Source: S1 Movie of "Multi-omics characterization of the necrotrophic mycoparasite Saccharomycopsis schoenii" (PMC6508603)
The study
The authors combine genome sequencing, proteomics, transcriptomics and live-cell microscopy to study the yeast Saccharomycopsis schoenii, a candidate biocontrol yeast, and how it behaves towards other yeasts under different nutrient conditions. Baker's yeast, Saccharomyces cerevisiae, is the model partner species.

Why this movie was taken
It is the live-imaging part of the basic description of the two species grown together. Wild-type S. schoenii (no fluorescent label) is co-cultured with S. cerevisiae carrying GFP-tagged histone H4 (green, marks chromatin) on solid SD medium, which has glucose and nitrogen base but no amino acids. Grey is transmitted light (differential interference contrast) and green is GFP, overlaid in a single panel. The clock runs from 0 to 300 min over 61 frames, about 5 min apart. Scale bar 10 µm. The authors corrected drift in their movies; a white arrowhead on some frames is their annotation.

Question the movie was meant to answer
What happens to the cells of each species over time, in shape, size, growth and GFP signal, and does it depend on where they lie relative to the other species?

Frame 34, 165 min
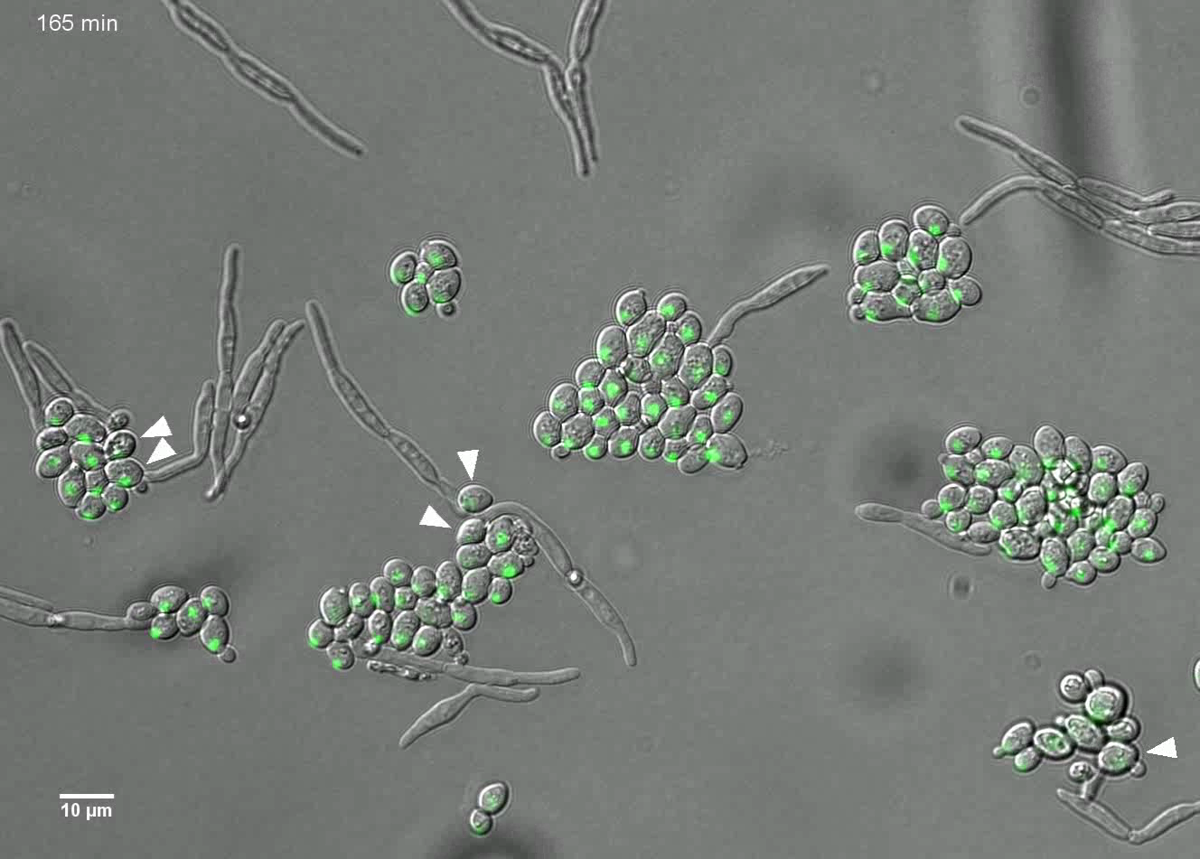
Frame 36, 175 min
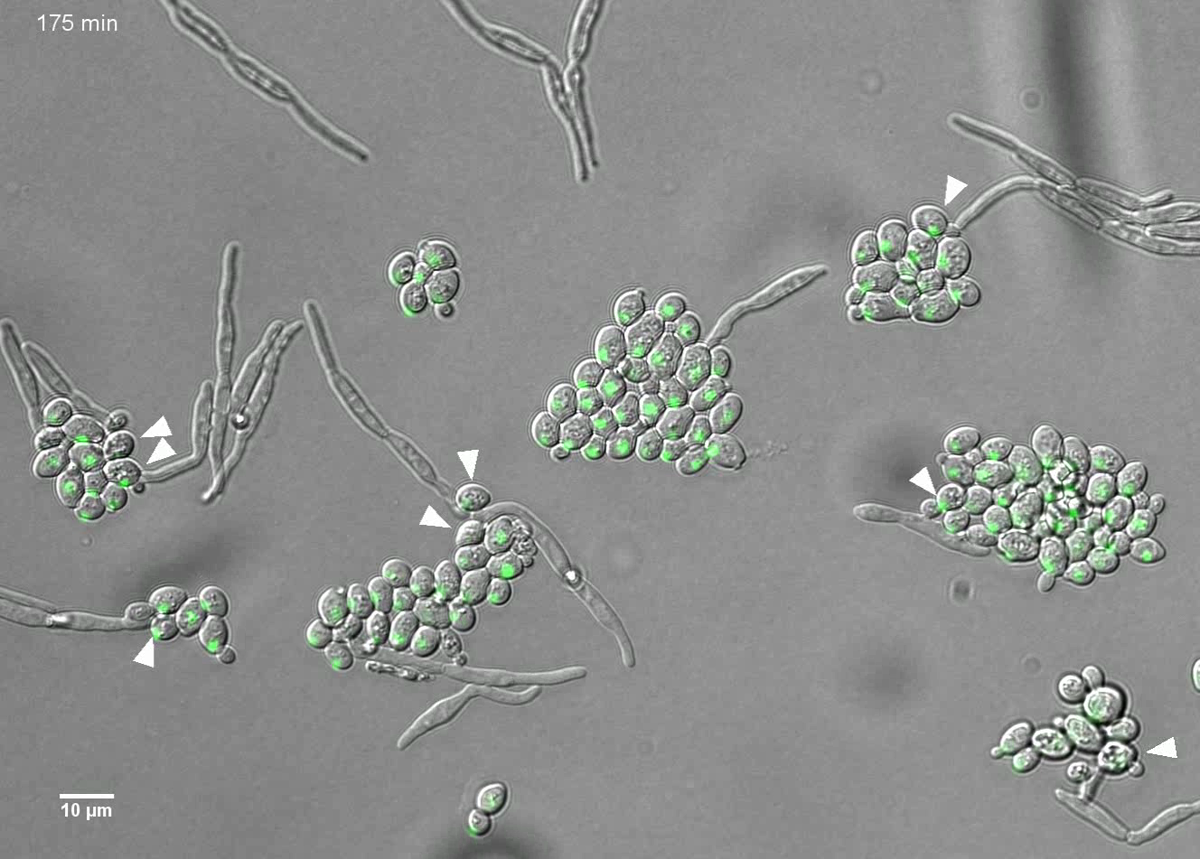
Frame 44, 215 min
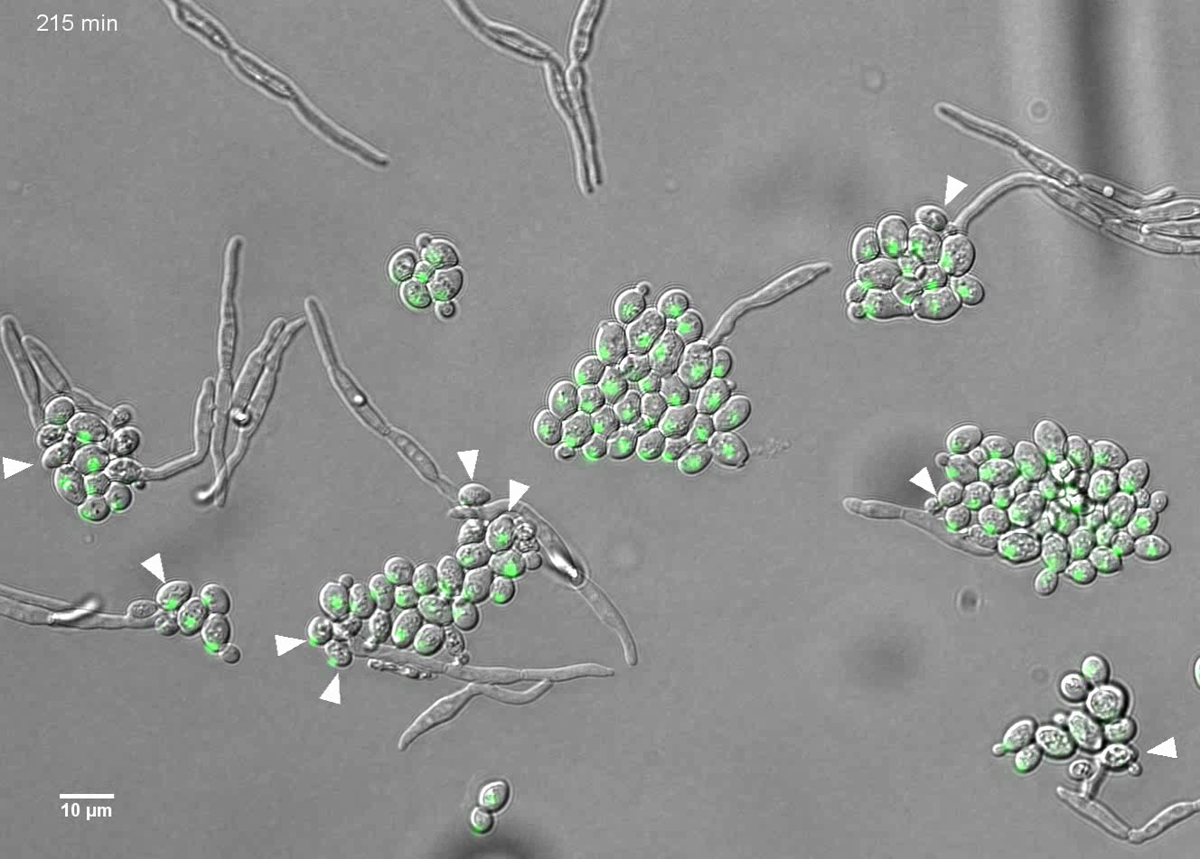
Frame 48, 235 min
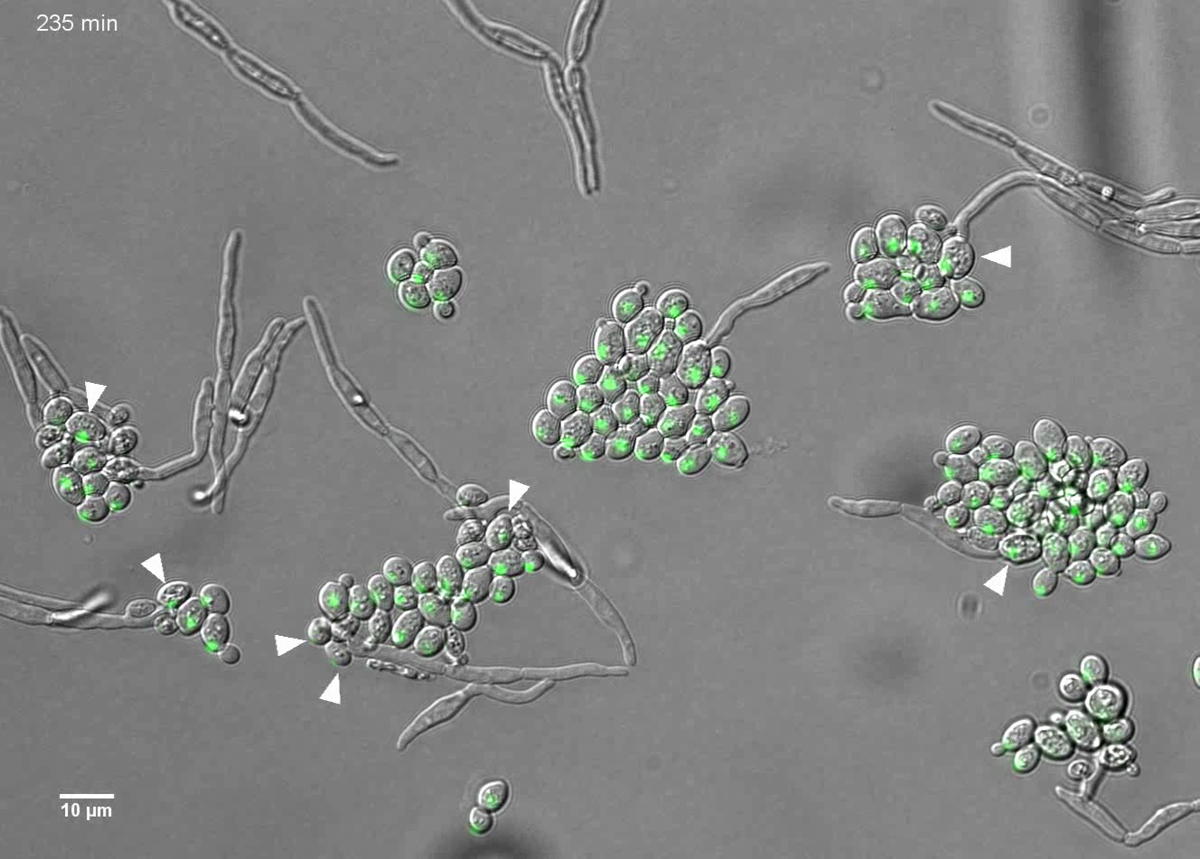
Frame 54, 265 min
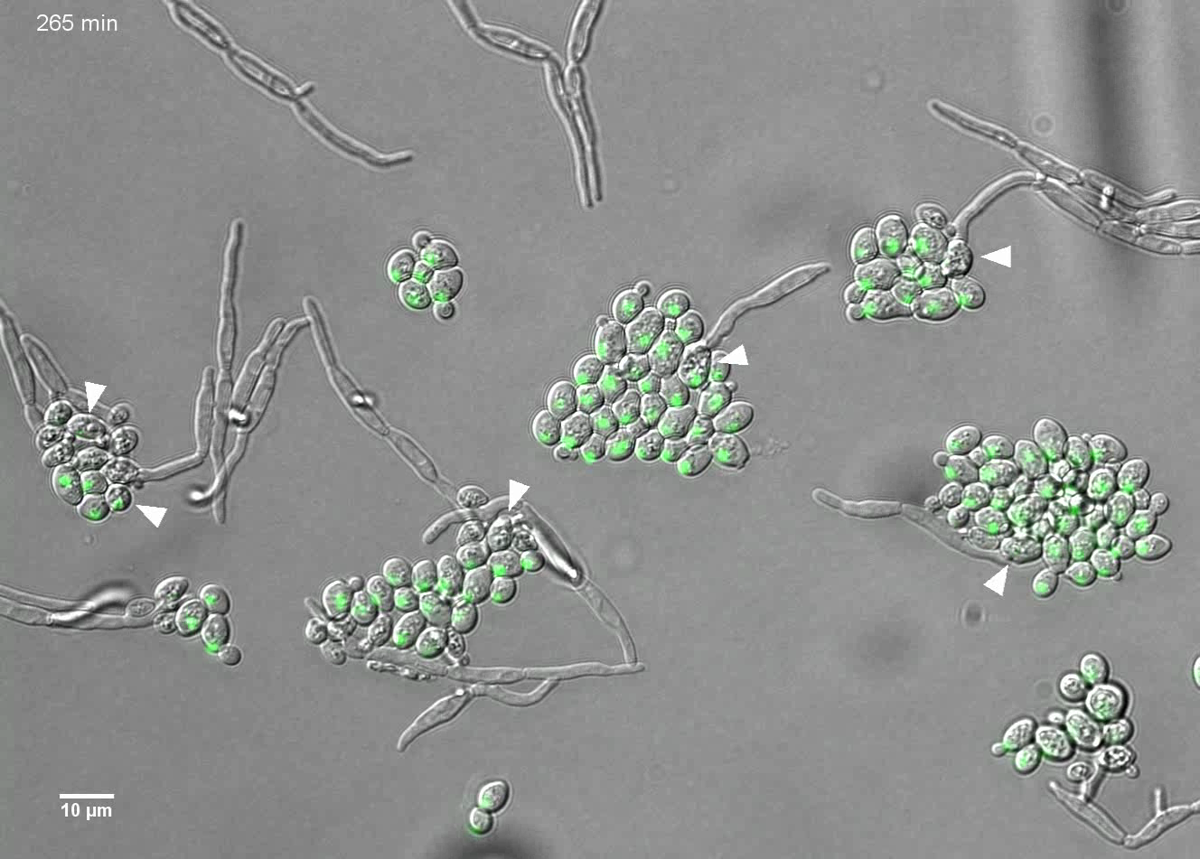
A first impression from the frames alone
One parked S. schoenii tip kills two adjacent prey about an hour apart, suggesting a handling time. Seen: the curved tip reaches the cluster at about 175 min. Its first victim roughens by about 185 and shrinks. The cell beside it stays full with H4-GFP until about 235, then roughens at 240-245 and collapses by 255-265. The tip barely advances in between, although the second cell lies next to the contact site throughout. My notes give similar gaps at the chain tip (about 110, 195 and 235 min) and the lower-right branch (about 125 and 170-175), a spread of roughly 40-85 min. Inference: each kill may be followed by a refractory or feeding period before the same site can attack again, as in classical predator handling time. The first and second attack need not use the same peg.

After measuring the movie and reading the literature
Predator yeast regrows before reaching its next prey
A predatory yeast filament kills a second baker's yeast cell about an hour after the first, but in the three clearest cases it first had to stop, start growing again and cross a gap to touch the second cell, so the delay is no proof of a rest period between kills.

The first reader proposed that one Saccharomycopsis schoenii tip kills two neighbouring baker's yeast cells about an hour apart because each kill is followed by a refractory or feeding period.

First, what speaks against a simple story. The claim needs stalling to be tied to killing, and the control is mixed: of two tips that touch no prey, one stalls for 30 min as completely as the attackers and one does not. The chain tip also slows briefly before visible contact. The movie therefore does not show what causes a stall. Interval distributions, pegs and predator nuclei cannot be tested here, and there is no second movie.

The two deaths at the upper right are real and correctly timed: the first victim roughens at 185 min, the second at 235-240. But the premise that the second lay at the contact site throughout fails. The tip arrives on the first cell's bud at 165-170 min. From 170 to 200 it sits about 1.5 µm from the second cell, then at 205-215 it grows, bends and touches it; that cell roughens 20-25 min later.

I looked at six pairs of successive kills. In three (upper right, chain first to second, lower-right branch) the predator is separated from the second victim, resumes growth, reaches it and kills it. In three (chain second to third, third to fourth, centre) contact is not resolvable, or a second hypha is present. In none is available prey clearly left alone. The intervals run from about 25-35 min to about 70 min, not a fixed wait.

So at the three clear sites, part of the delay is renewed growth and a new attack. That sequence is seen. That the stall is a predation-linked arrest, and that a new peg is made, is inferred from the literature. The stall outlasts the first sign of death by about 15-25 min at all three sites, so a feeding delay remains possible, as do mechanical blocking and an ordinary cell-cycle pause.

The source paper does not discuss this in the passages read, though Fig 1A shows serial victims; S1 Fig, S2 Fig and the S1 Table document do not bear on it. The nearest paper, PMC11392346, reports halted growth, resumption at the previous position, terminal pegs, a new peg per attack and a second attack by one predator; PMC6175896 reports the same arrest and resumption earlier. What is left as new is only a rough per-tip interval between kills from a few sites. The finding is largely already explained.

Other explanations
1. Feeding or refractory period, as in handling time (0.2 as the main part of the delay). For: stalls outlast the first death sign by 15-25 min at 3 of 3 clear sites; chain 2 to 3 waits 45-50 min with contact unresolved. Against: no pair (0 of 6) clearly shows available prey left alone; the centre pair is only 25-35 min apart; a prey-free tip stalls too.

2. Cell-cycle or septation pause unrelated to prey (0.25 as cause of the stall). For: 1 of 2 prey-free tips stalls for 30 min or more. Against: at 3 of 3 clear sites the stall begins near contact. No nuclear or septum marker in the predator to decide.

3. Mechanical block by the bud of A or by the victim (0.3 as contributor). For: the upper-right tip stops on the bud and bends round it. Not tested.

4. Hidden second predator kills B (0.03). None seen, and the bent tip sits on B. It cannot be excluded at the centre, where a second hypha touches the cell.

5. B dies because A lysed (0.02). Other visible neighbours of A and B keep outline and GFP to 300 min.

6. Drift, focus or bleaching (below 0.02 for the gap). Tip and wall are measured in one strip. Focus does affect GFP sums.

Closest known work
- Nearest: PMC11392346 (opened), same species and H4-GFP prey. Growth halted during predation and resumed at its previous position (n=21); pegs are terminal, and 'a new predation cycle inevitably required' a new one; killing takes about 16-25 min; one predator attacks at 20 and again at 192 min. Left as new: only the per-tip interval between kills (about 25-70 min here, few sites).
- PMC6175896 (opened), C. auris prey. No apical growth during interaction, resumed after successful attacks. No interval.
- PMC12857228 (opened by keyword). Population killing rates; no fitted handling time found.
- PMC13608737 (review, opened by keyword). No match for handling, successive or refractory.

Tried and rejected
- First crops missed the victims.
- A first free-tip kymograph missed the hypha. The control was rerun by tip tracking and came out partly against a predation-specific stall.
- The automatic approach fit over 80-155 min failed before 140 min and is not used; only positions from 140 to 160 are.
- The bottom free-tip track jumps after about 160 min and is not used there; its early stall is not a clean no-prey control.
- Lower-left pair dying at about 200-215 min: attacker not visible, so not counted, although near-simultaneous deaths would speak against a refractory period if one tip did both.
- Left cluster: several predators, not counted.
- Cannot be run here: peg dye, predator nuclear marker, 1 min sampling, interval distribution, other movies.

